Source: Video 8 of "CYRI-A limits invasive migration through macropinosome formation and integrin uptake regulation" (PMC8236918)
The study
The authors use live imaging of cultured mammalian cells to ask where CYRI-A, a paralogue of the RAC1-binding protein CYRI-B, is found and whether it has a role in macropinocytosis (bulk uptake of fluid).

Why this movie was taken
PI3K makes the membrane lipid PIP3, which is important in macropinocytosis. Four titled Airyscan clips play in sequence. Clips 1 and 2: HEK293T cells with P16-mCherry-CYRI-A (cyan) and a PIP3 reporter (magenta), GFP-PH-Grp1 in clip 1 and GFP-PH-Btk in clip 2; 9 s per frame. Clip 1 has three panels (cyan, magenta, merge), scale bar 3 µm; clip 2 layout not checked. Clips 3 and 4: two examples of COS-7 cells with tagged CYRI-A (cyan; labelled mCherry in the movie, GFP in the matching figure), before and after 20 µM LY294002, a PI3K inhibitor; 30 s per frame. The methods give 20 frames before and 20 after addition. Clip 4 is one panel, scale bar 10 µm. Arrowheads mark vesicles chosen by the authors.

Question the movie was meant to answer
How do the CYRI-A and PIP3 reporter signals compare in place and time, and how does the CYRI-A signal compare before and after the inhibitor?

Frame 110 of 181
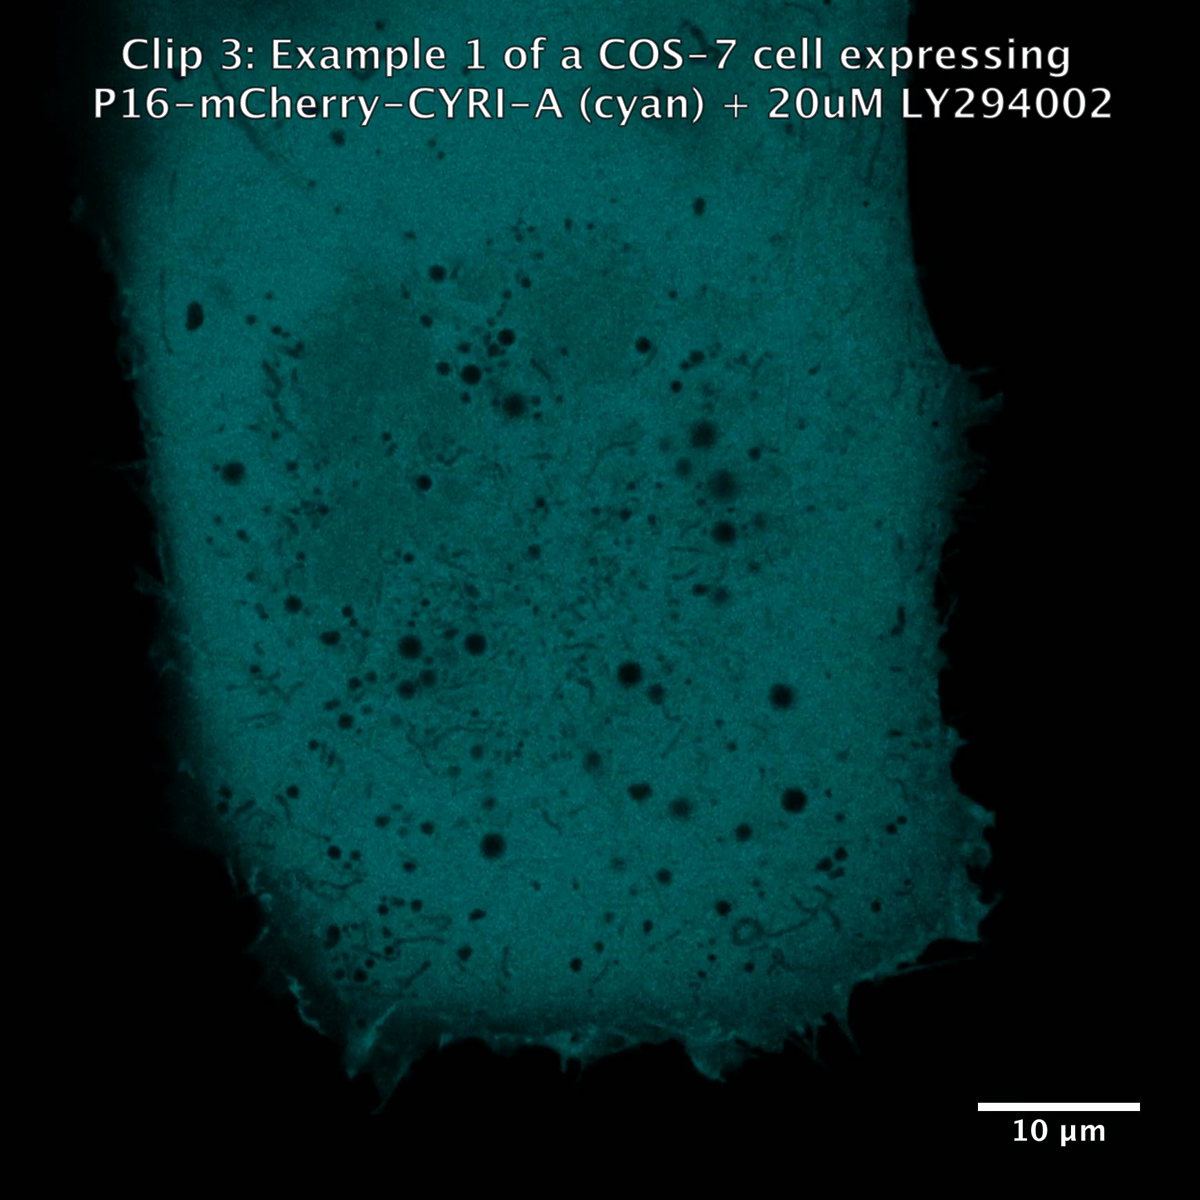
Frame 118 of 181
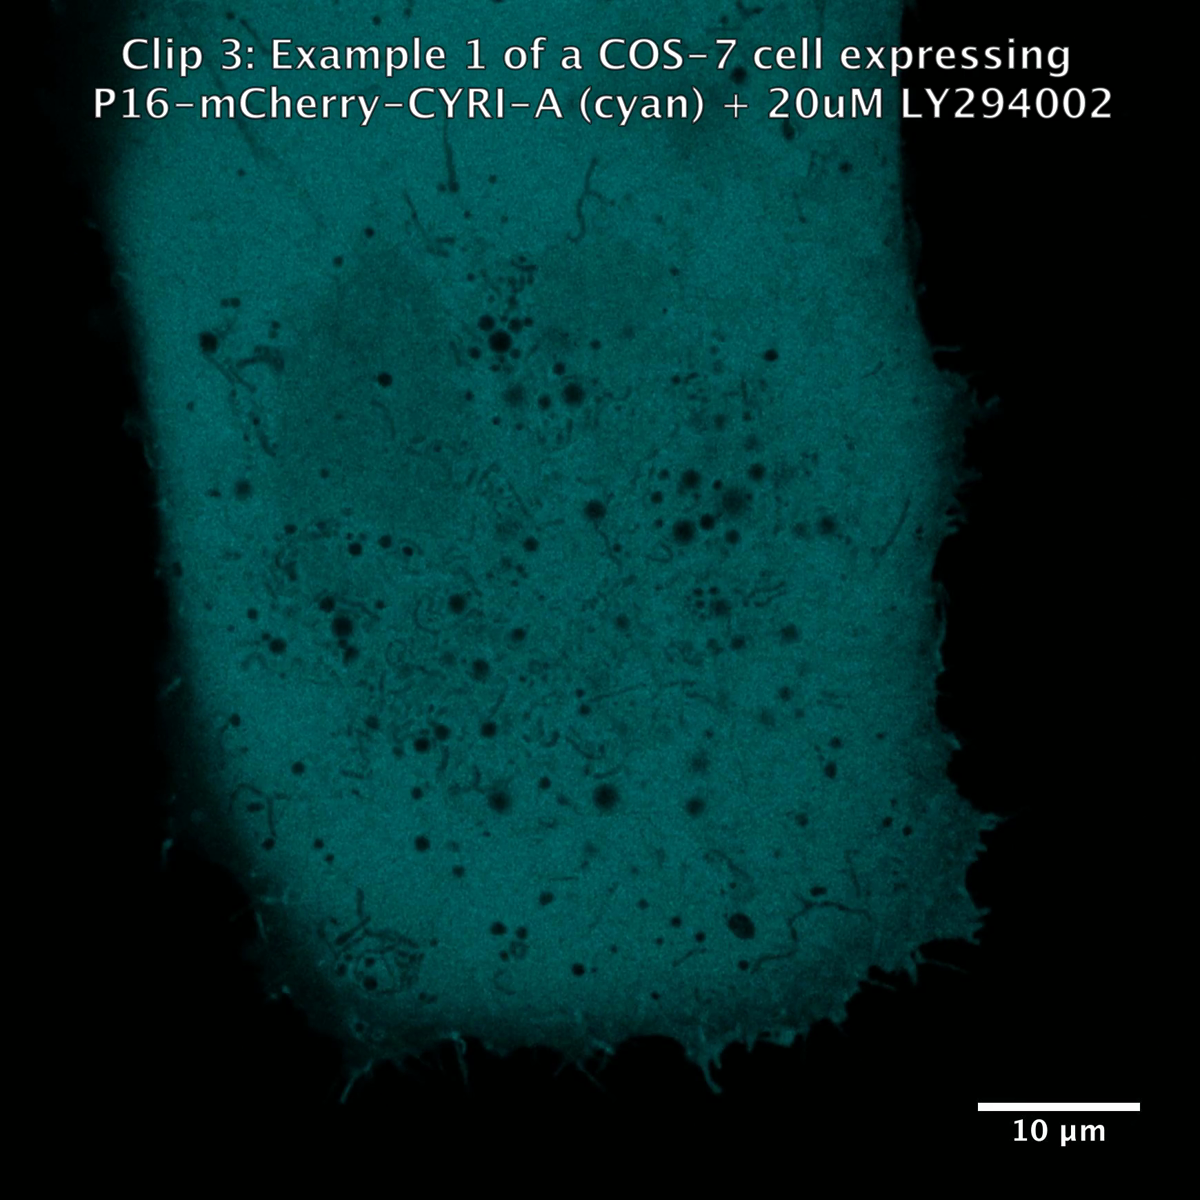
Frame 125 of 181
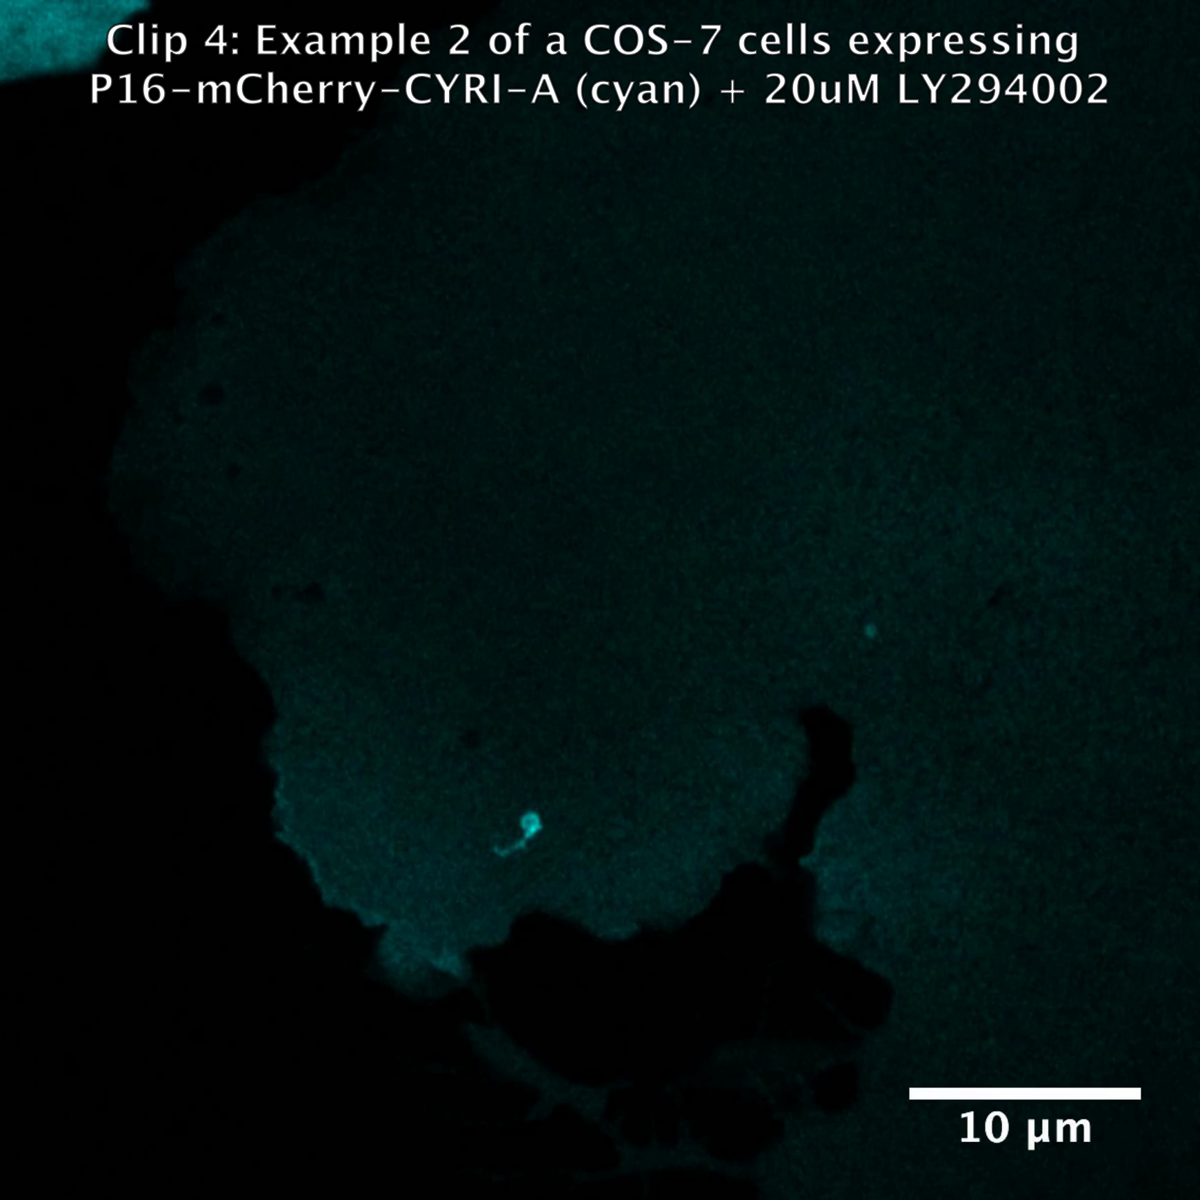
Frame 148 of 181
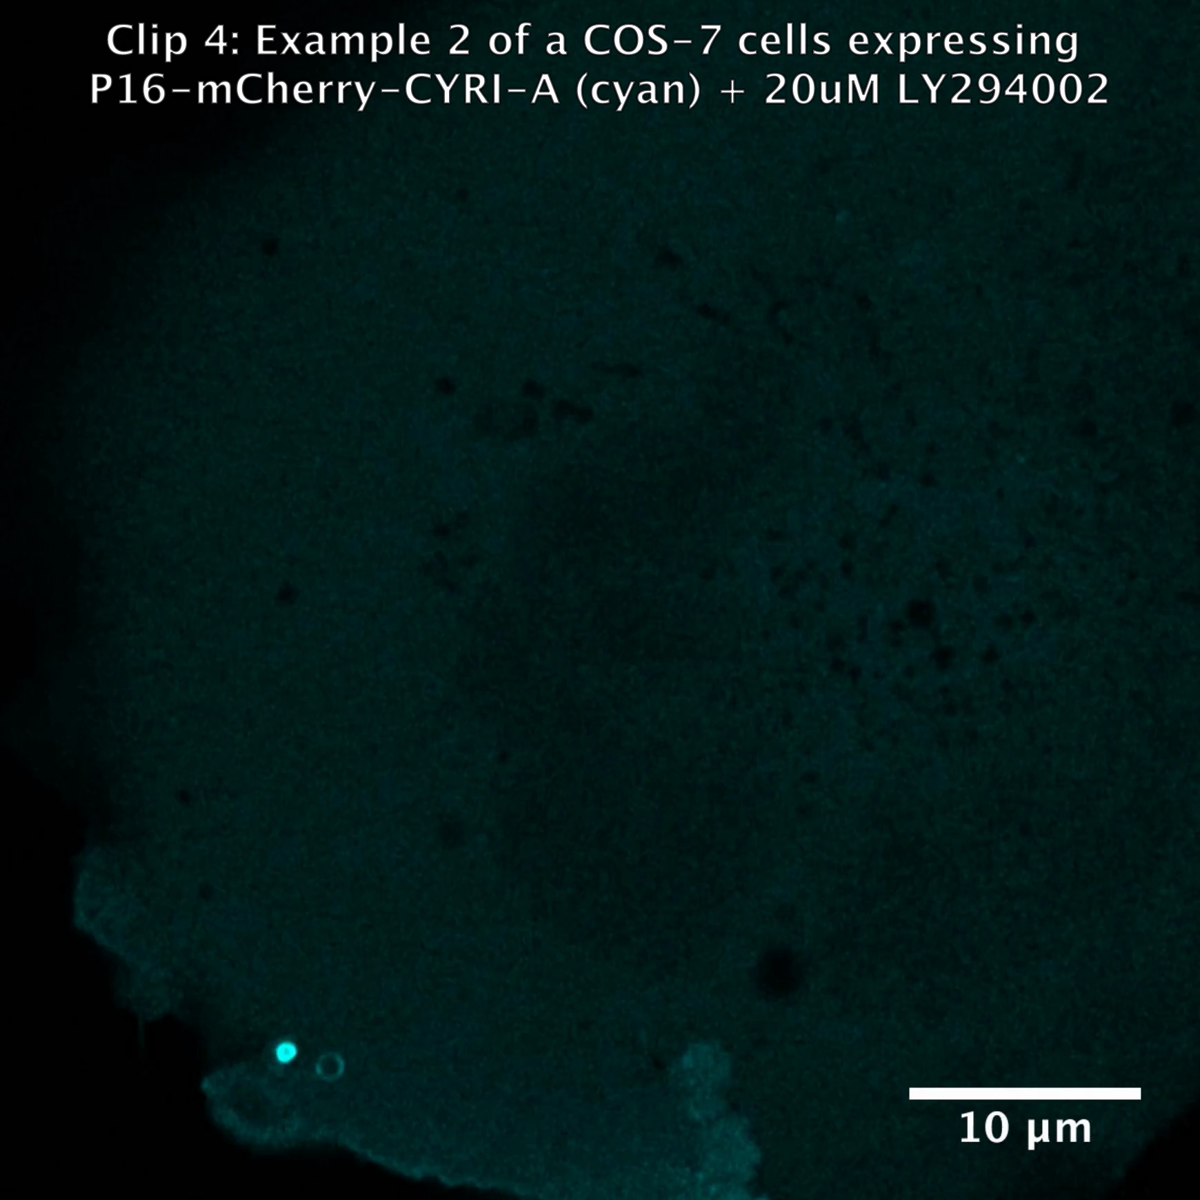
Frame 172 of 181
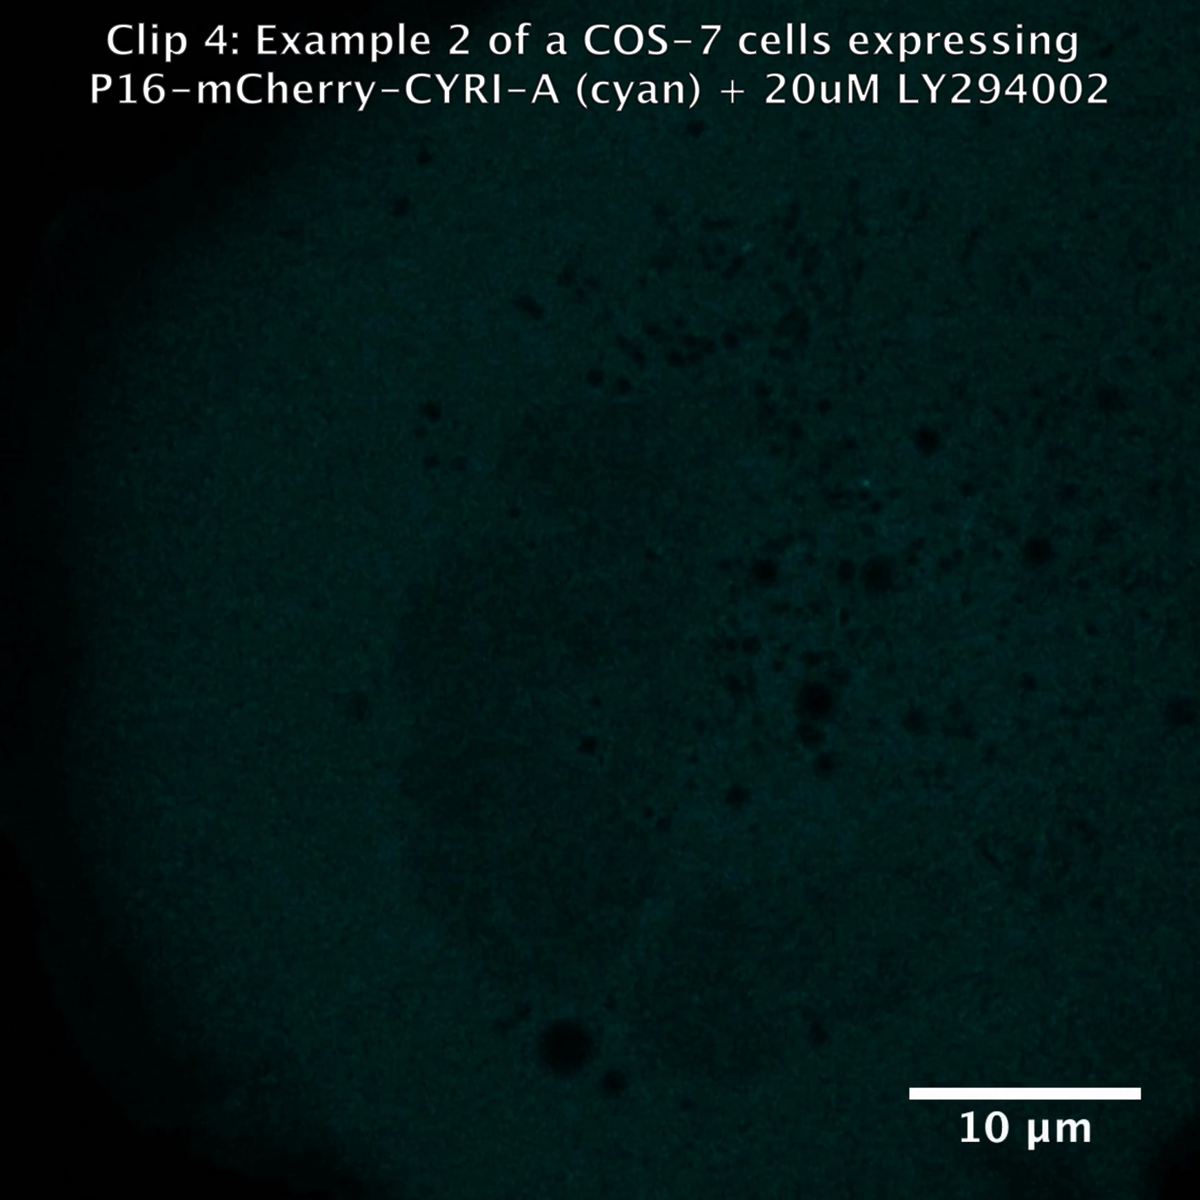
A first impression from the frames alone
CYRI-A labels vesicle tails and long tubules before the inhibitor. Seen: a coated vesicle with a bent tail at frame 125, a bright focus joined to a peripheral fold at 133, several curved strands at 139 and a strand several micrometres long beside a ring chain at 144. Established: sorting machinery retrieves membrane and receptors from macropinosomes through tubules in other cells. Inference: CYRI-A may stay on, or help form, retrieval tubules carrying RAC1 or cargo. Collapsed cup necks or ruffles seen edge-on are the main alternatives, and direction isn't resolved.

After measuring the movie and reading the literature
CYRI-A tubules are real but already reported
The RAC1-binding protein CYRI-A does coat short tails and micrometre-long threads beside newly forming uptake vesicles, but the source paper already describes and measures these tubules, and whether they recycle membrane was not tested.

Said first: the tests that would settle what these tubes do (a fluid or surface dye, a sorting or cargo marker on the tubes, fast 3D imaging) are absent from this clip and cannot be run. Their role is untested.

CYRI-A binds active RAC1 and gathers on newly forming macropinosomes. The first reader saw it on tails and long threads in the second COS-7 cell before the inhibitor, and suggested retrieval tubules.

Two of the four cited places hold up. At frame 125 a ring of about 1 µm carries a curved tail. At frame 143 a forked thread, 6.3 µm across its bounding box, ends at a small ring. Both are unsaturated and far above background. Frame 144 repeats 143. The strands at 133 and 139 lie in the marginal ruffle and are mostly folds.

The pattern is clear in 5 of 14 COS-7 CYRI-A clips viewed, possible in 2, and not seen in 7, most of those coarsely sampled. In V1, one body followed to its end fades with its threads after about 63 s. In V3 one vesicle has a tail that becomes a bead and disappears. In one cell a RAC1-binding mutant does not label the strands (0.91-1.10 times background, against 1.59-2.22 for wild type), so the label is recruited.

These facts favour early membrane: necks, tails and collapsing cups (about 55%). Two measurements pull the other way. In V1 both bodies (2 of 2) appear a frame or two before their threads, which also suits outgrowth from a formed vesicle. And the PIP3 reporter on elongated objects of V3 clip 8 is weak, 1.53 falling to 0.82 times background, so a cup-stage identity of the tubes is not shown. Retrieval stays at about 20%; the known recycling tubules sit on PtdIns3P-positive macropinosomes. Tubules from unclosed cups are known in macrophages, with Rab10; the link to CYRI-A is inference.

The observation is not new. The paper states CYRI-A tubules of 2 to 8 µm, plots lengths in Fig. 4 B and J, shows one with a vesicle in Fig. 4D, and arrows this very thread at 390 s in Fig. 7G. A later paper reports CYRI-B tubules.

A caution: the strands peak at 240 s and are nearly gone by 450-570 s, before the inhibitor label at 600 s. In this cell their absence after the drug is weak evidence; the paper's conclusion rests on counts of cups and vesicles in nine cells.

Verdict: ordinary and already reported; the retrieval role is untested.

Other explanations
A. Retrieval/recycling tubules from sealed macropinosomes (first reader): about 20%. For: threads attach to rings; in V1, 2 of 2 bodies precede their visible threads; the bead at V3 frame 327 could be scission. Against: threads share the short CYRI-A coat period, put by the paper before RAB5A, whereas the JIP4/retromer tubules are on PtdIns3P-positive macropinosomes. No cargo or sorting marker on the tubes and no proof that the parent is sealed: 0 events test it.
B. Ruffle or fold edges seen edge-on: about 75% for most strands at 133 and 139; about 10% for 125 and 143, which sit behind the margin, are thin and end in rings.
C. Pre-existing endosomal tubules or mitochondria: under 5%. Dark lines of excluded signal are seen in these cells and the bright threads are transient.
D. Noise, saturation or compression: excluded for 125 and 143; saturation hides shape in the ring chains.
E. Overexpression making or stabilising the tubules: not excluded and compatible with any of the above, as the protein is tagged and transiently expressed.
The remaining share (about 20% between explanations) is undecided.

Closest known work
Nearest: PMC8236918 (source; opened by passages, figures viewed). Same protein, cell line, structure and this very event, with lengths plotted; no function given to the tubules. Nothing of the observation is left as new; only the untested role is open.
PMC11219039 (opened, passages): CYRI-B in COS-7 on vesicles "and tubules that connect with the vesicles", up to 17 µm. Paralogue, same structure.
PMC8203412 (opened, passages): in RAW264 macrophages many cups turn into Rab10-positive tubules after RAC1 is switched off. Similar shape and RAC1 timing; differs in cell and marker, and those tubules persist under PI3K inhibitors whereas CYRI-A signal is lost (which may mean only loss of label).
PMC8325962 (opened, passages): JIP4/Phafin2 promotes retromer-containing recycling tubules on PtdIns3P-positive macropinosomes. The process the first reader had in mind, at a later membrane stage.
PMC10212538 (opened, passages): CYRI review; early macropinosome tubulation "presumably to retrieve membrane" as general background, not tied to CYRI in the passages read.
PMC5537229 (search abstract only): tubular β1-integrin uptake network inhibited by active RAC1.

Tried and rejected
Automatic lengths in V1 clip 2 merged edge folds and split threads at masked arrowheads, so totals are not used as tubule counts. Panel-based partner ratios for V3 clips 3 and 4 are invalid (full-width merges, not three panels) and discarded. The earlier statement that the strands carry PIP3 reporter was weakened: the measured ratios do not establish it. Reading the absence after LY294002 as drug proof in this cell was rejected, because the burst had ended before the label.

